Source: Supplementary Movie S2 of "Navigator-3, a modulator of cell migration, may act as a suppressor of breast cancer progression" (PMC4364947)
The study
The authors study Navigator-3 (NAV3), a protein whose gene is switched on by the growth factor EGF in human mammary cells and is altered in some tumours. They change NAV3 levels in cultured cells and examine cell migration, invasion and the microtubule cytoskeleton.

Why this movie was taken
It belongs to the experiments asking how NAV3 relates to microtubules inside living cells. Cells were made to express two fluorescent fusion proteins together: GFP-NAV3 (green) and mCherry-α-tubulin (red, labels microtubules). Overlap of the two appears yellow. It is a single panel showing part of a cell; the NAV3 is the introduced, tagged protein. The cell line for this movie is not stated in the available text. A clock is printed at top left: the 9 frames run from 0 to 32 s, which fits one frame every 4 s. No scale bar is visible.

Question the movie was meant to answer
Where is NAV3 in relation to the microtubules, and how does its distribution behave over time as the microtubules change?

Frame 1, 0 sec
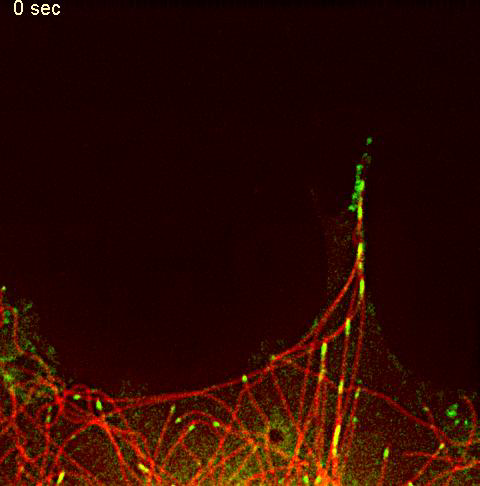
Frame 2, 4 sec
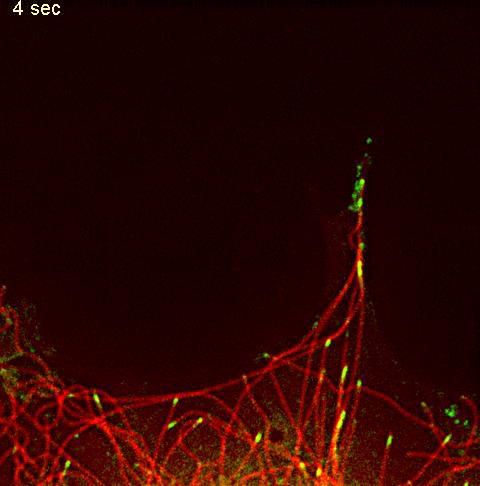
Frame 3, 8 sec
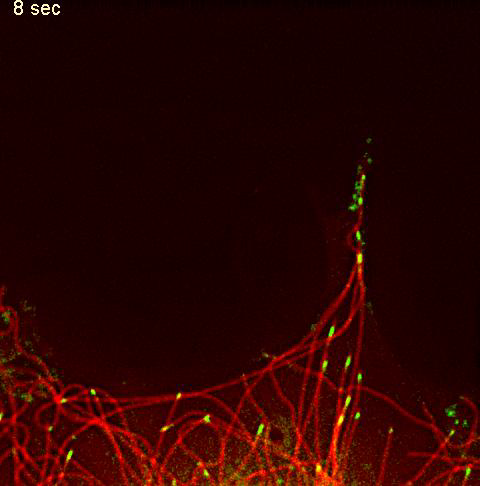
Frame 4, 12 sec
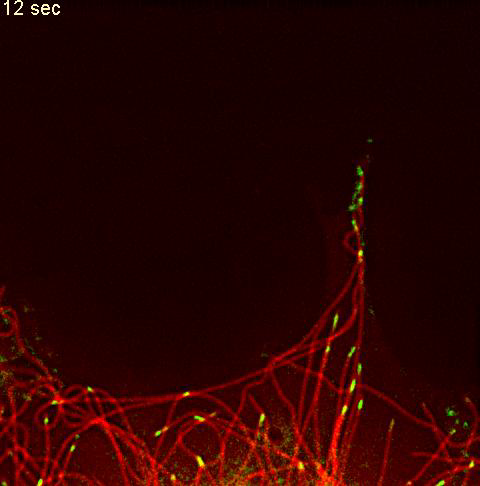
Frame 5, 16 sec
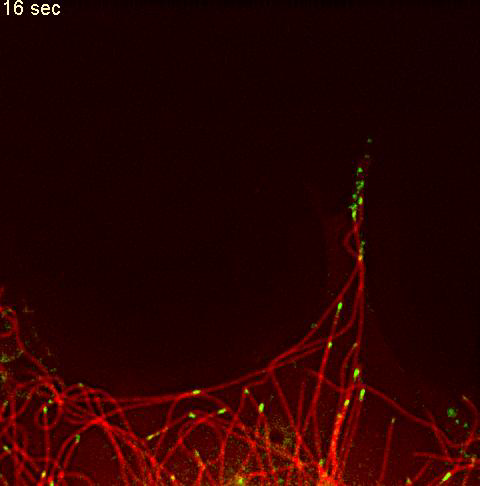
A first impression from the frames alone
Tagged NAV3 tracks growing microtubule ends and is nearly absent from the older lattice. Seen: short NAV3 caps move outward as the tubulin shaft lengthens, and the shaft behind stays nearly bare. The clearest retreating ends carry no NAV3. Established: EB-dependent plus-end tracking proteins behave this way. Inference: NAV3 binds a short-lived state of newly added lattice. This is the movie's central result and the background does not state it.

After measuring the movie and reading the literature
Tagged NAV3 rides on growing microtubule tips
In the one cell filmed, the tagged protein NAV3 forms short bright caps on growing microtubule ends, dims when growth slows and was absent from the two cleanest shrinking ends, which is what the source paper says this movie shows, crediting a 2009 report that this protein family tracks microtubule ends.

What cannot be tested comes first. The movie has no EB marker, no mutant and no untagged protein, so it shows where introduced NAV3 goes in one cell, not why.

A microtubule grows mainly at one end, and some proteins collect there only while it grows. NAV3 behaves so here. In 37 aligned images of eight caps, tubulin is full behind the cap and lower ahead of it in 35. Those caps moved forward in 36 of 39 steps, though I picked moving ones by hand. An unselected test agrees: tubulin rises at 117 of 256 green peaks (46%), against 16% of shaft points; and peak green above 60 is found in 60 of 104 segments gaining tubulin but in 18 of 93 about to lose it. An isolated end and its cap advance together. Cap brightness follows step size after allowing for frame number (0.65, P = 0.008).

Several measurements went the other way. More than half of the automated peaks (139 of 256) showed no measurable tubulin gain, 29 showed a loss, and 18 losing segments did carry green; crossing and sideways-moving shafts could cause this but were not sorted out. Two of two clean retreating ends were bare, yet end B kept a weak cap through a small slip. Four of four puncta at the protrusion tip stayed put, so NAV3 is not only on ends. Faint green lay on shafts in frame 1, and bleaching with display clipping makes later shafts look barer.

The best explanation is plus-end tracking, probably through EB1. The EB1 part comes from the paper: shared comets (Fig S5), a pull-down (Fig S6D) and a diffuse GFP control (Fig S6A). The first reader's further inference, that NAV3 itself binds a short-lived lattice state, is untested; the paper favours hitchhiking on EB. Hence 'partly supported' for the interpretation.

The finding is the paper's own: it cites this movie for 'dynamic tracking of the tips of growing MTs by NAV3'. The nearest other paper opened, the Navigators review PMC9877351, says all three family members partly sit at plus ends and also elsewhere. The claim should not be widened to the natural protein: in the review file, endogenous staining lies along whole shafts in MDA-MB-231 cells, and a referee doubted tip tracking outside overexpressing COS-7 cells. The companion movies show no microtubules. What remains new is the quantification, which is ordinary for this class of protein.

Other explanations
1) Display clipping makes NAV3 look restricted to ends. For: zero-green pixels 7% to 52%; lattice green 29.6 in frame 1. Against: caps are 3.7-fold lattice in frame 1 and move with ends. About 3% as the whole account; it does exaggerate the bareness.
2) Cargo moving along existing shafts. For: 139/256 automated peaks show no tubulin gain; some caps pass over other microtubules. Against: red falls ahead in 35/37; isolated cap and end advance together. About 2% for the tracked caps; not excluded for a minority of spots.
3) Direct binding to new lattice, without EB. For: co-sedimentation with microtubules. Against: EB1 pull-down and co-localisation, SxIP motifs. About 10-15%, perhaps as a contribution; untested here.
4) Channel offset or sequential exposure. Could displace a cap by a few pixels; cannot make it move or follow growth. About 1%.
5) GFP alone gathering at ends. Against: diffuse GFP control, one cell shown in Fig S6A, with no movie of it. Below 1%.

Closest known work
Nearest opened: PMC4364947 itself (source), same movie and same conclusion. PMC9877351 (opened, passages; Navigators review 2023): all three Navigators partly at plus ends; SxIP use shown for NAV1 and NAV2, assumed for NAV3; Navigators also away from ends, with slow recovery of non-end GFP-NAV1 in COS-7, which resembles the stationary puncta here but for NAV1. PMC11231287 (opened, passages; NAV3 variants 2024): calls NAV3 a plus-tip protein; no comet measurements in the passages read. van Haren et al. 2009 (no PMC record found in my searches, not opened; known by title and citation): Navigators are plus-end tracking proteins. PMC2761489 (abstract only): EB1 reads tubulin nucleotide state. Left as new: only the numbers, that cap brightness scales with step size and that ends losing tubulin carry less NAV3; both are expected of a +TIP.

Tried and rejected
Counting caps over time: bleaching and frame-1 noise drive the number (183 peaks to 51). Hand tracks alone: biased by seeding, so the automated gain/loss test was added; it agrees in direction but leaves 139/256 peaks without a measurable tubulin gain and 18/93 loss segments with green. Third candidate bare end at (322,343): ambiguous, green 58 nearby. Right-hand shaft: other tips cross it. Retreat speed: not measured, shafts vanish within one 4-s interval. EB dependence, GFP-alone movie and endogenous NAV3: no data in these movies.

